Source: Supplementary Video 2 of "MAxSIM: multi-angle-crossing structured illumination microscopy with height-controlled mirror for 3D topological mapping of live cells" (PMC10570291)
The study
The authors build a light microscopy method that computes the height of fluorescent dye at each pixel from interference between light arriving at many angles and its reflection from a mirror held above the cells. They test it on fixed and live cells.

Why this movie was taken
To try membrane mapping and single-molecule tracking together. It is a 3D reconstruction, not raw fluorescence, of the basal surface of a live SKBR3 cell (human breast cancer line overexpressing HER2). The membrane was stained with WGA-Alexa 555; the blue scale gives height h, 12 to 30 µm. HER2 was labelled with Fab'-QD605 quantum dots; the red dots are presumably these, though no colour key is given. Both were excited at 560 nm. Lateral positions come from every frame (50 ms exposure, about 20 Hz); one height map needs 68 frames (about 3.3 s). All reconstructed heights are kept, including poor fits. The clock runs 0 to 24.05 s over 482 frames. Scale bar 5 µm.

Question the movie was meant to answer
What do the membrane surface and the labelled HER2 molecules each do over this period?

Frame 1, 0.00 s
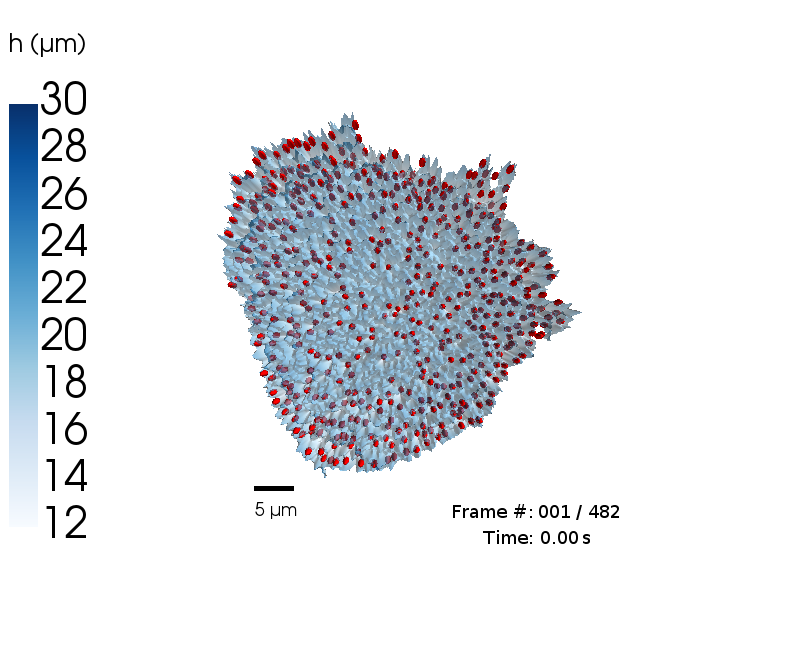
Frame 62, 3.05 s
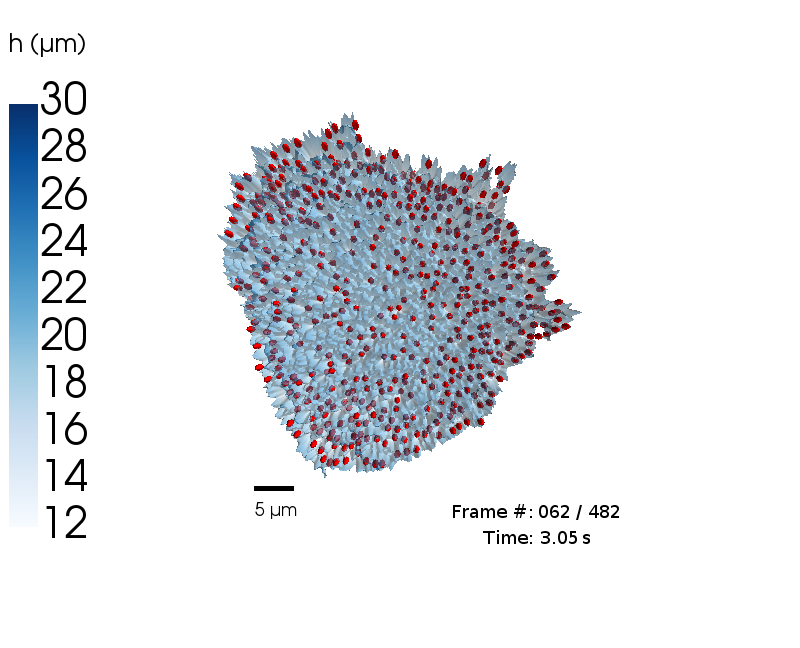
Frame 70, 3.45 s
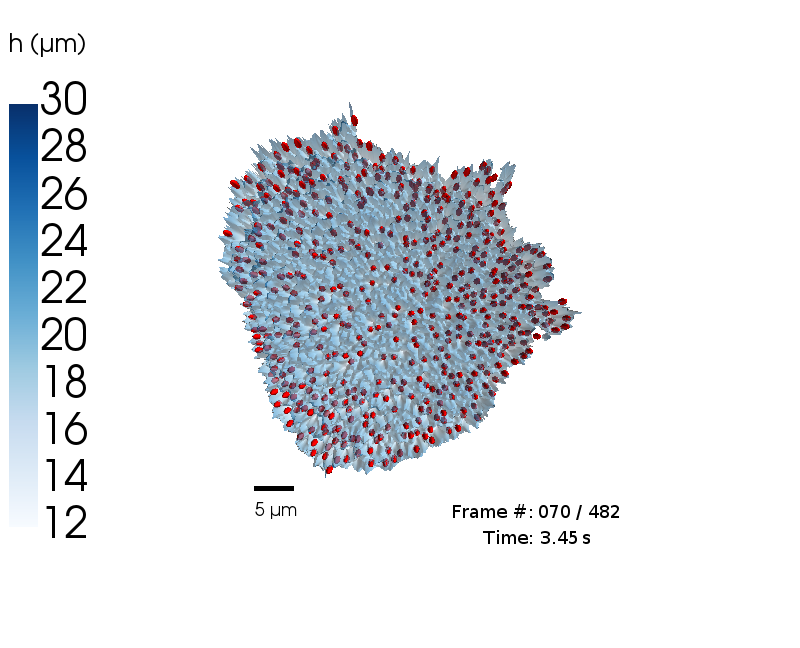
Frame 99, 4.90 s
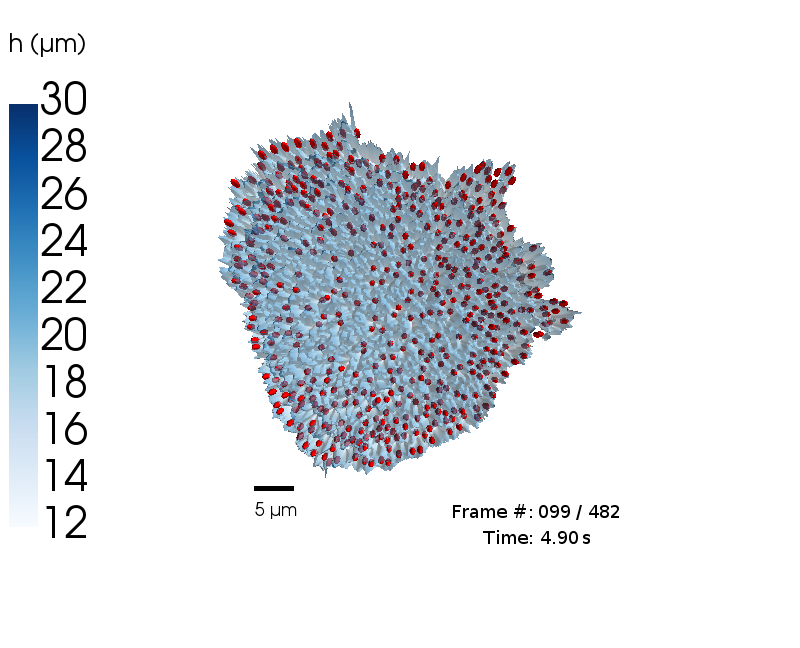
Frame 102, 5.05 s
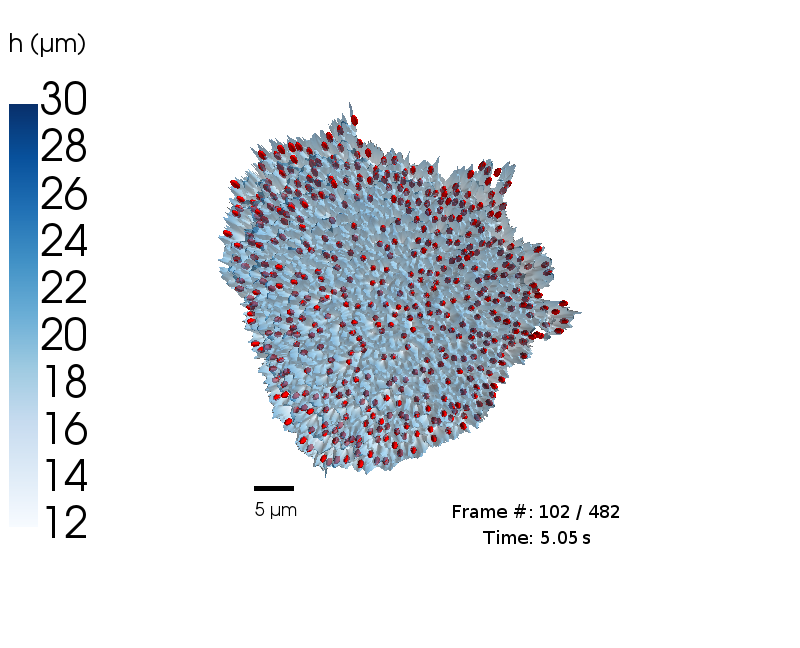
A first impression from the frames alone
HER2 marker turnover partly follows the 68-frame illumination cycle, so the on/off pattern may carry each dot's own height. Measured in the notes: marker patterns 3.45 s apart, close to the period of one height map, match slightly better than patterns a little closer or farther apart in time, and about three fifths of interior markers are not found again after 50 ms. Known: the method changes the illumination angle through each cycle, and the interference makes excitation depend on height and angle. Inference: a dot may cross the detection threshold only at certain angles. Part of the apparent mobility would then be illumination phase, and a dot's pattern over one cycle could give its height independently of the WGA membrane.

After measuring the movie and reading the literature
Receptor dots flicker with the scanned light
In one movie of one live breast cancer cell, the dots marking HER2 flicker partly in step with the microscope's changing illumination angle, and under the stated angles that flicker implies a distance of about 12 µm from the mirror, where the membrane map shows about 22 µm.

Two tests the claim needs could not be run: raw single-dot intensity against angle, and the same effect in a second movie with dots. A third, repeatable absolute height pixel by pixel, was run and failed (r 0.04). Everything here is one cell in one rendered movie.

The movie plots HER2 dots on a height map while the illumination angle is swept over and over. If a dot is seen only when its height falls on a bright interference fringe, its coming and going is partly optics. That much is seen. The map changes every 69 frames. Marker patterns match best at lags 69, 138 and 207, with side lobes six to seven frames away. Shuffling frames within cycles removes the effect: 0.0217 observed, 0.0018 the largest of 1000 shuffles. The stripe spacing shrinks from about nine frames at shallow angles to five or six at steep ones. The paper's formula, with its stated angles, explains 80% of the variance of the phase-by-phase matrix.

The effect is a modest part of turnover. About half of interior markers are not re-found after 50 ms; matching falls to 42% at half a fringe and recovers to 44.5% at one. Causes of the rest are untested.

Can a dot's pattern give its own height? Only partly. Sites keep their fringe phase from cycle to cycle above chance, and 76 tiles agree between odd and even cycles (r 0.51). But the disagreement is as large as the tile spread, and phase is ambiguous by 235 nm.

A conflict follows. Under the stated angles the dots sit 11.6 to 12.05 µm from the mirror in 7 of 7 cycles, while the map of what appears to be the same cell reads near 21.9 µm. Surface receptors cannot sit 10 µm from their membrane. Simulated dots at 21.9 µm would have been recovered. The authors report 22 µm ridges for SKBR3 and about 11 µm for MCF7, and start fits from ridge height or the number of maxima, which noise can inflate. I infer that many map heights may be too high.

Against this, the map is partly repeatable (r 0.31 to 0.61), and finer angle steps fit nearly as well: 0.35° gives 19 µm and 0.3° gives 23 to 25 µm at R2 0.75 to 0.77. The spectral peak falls over time while the fringe phase suggests a small rise. Some markers may be WGA spots rather than HER2. Raw stacks and the ridge height used would settle it.

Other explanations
1. Map-refresh or rendering artefact. Against: the fringe is present inside single maps, and the across-map comparison always spans the same boundaries; refreshes would not chirp. About 1%.

2. Static hot spots or slow motion alone. Against: each map's mean is removed, and shuffling abolishes the effect. About 1%.

3. Markers are partly bright WGA spots, not QDs, both dyes being excited together. For: near-constant count and negative phase correlation at 0.9-1.3 µm suit a detector that ranks local contrast. Not tested: no raw channels. The fringe would still give a membrane height, but not one for HER2. About 40% that this contributes substantially.

4. Lateral fringes. Against: one beam is used for axial scanning and described as laterally constant, and the axial model fits. About 3%.

5. Actual angles finer than stated, so the true height is near 22 µm. For: R2 falls only to 0.745-0.769 for 23-25 µm at a 0.3° step, and 22 µm ridges are reported for SKBR3. Against: nominal geometry fits best (0.799), and the authors report angles within 2% of theory. About 25%.

6. Pure QD blinking. Against: no reason to chirp or lock to the scan. Likely part of the remaining turnover, untested.

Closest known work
PMC10570291 (source) is the only paper I opened. Same: angle-scanned interference gives height per pixel, and this scan also tracks dots. Left as new: the dots' own detection gaps carry the scan's fringe, and give a different height from the map.

Not opened, search excerpts only: PMC6704125 (SAIM hardware; no single-dot detection in the excerpt), PMC8016974 (axial tracking of single nanoparticles on a mirror from emission self-interference), PMC7822951 (SIMPLER, single-molecule z from TIRF intensity), PMC7729501 (QD labelling of HER2 in breast cancer cells; no interference in the excerpt).

Eight-odd searches found nothing on detection gaps locked to an angle scan. ROSE-Z and ModLoc, which I recall as giving single-molecule z from modulated excitation, were not returned and are untested leads. The principle is therefore known in kind; novelty is limited to this case.

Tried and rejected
Synchronous flashing of the whole cell: no obvious cycle in count, no common phase (0.018). Per-pixel absolute height: not reproducible.

Drift: the fringe phase advances by 4-7.5 nm in 5 of 6 steps (-3.5 in the first), 35 nm over six cycles; the upper-right quadrant shows none (-1.1 nm mean), a scan-timing lag would look similar, and the spectral peak moves the other way. Not claimed.

Neighbouring sites sharing a phase: coherence 0.64 at 0.43 µm is within marker size; it turns negative (-0.08, -0.11) at 0.86-1.29 µm and is near zero beyond, so no smooth fringe map was obtained.

Two scripts failed (a check no output, a check coding error) and were redone. Map heights come from hue under rendered lighting and are approximate.

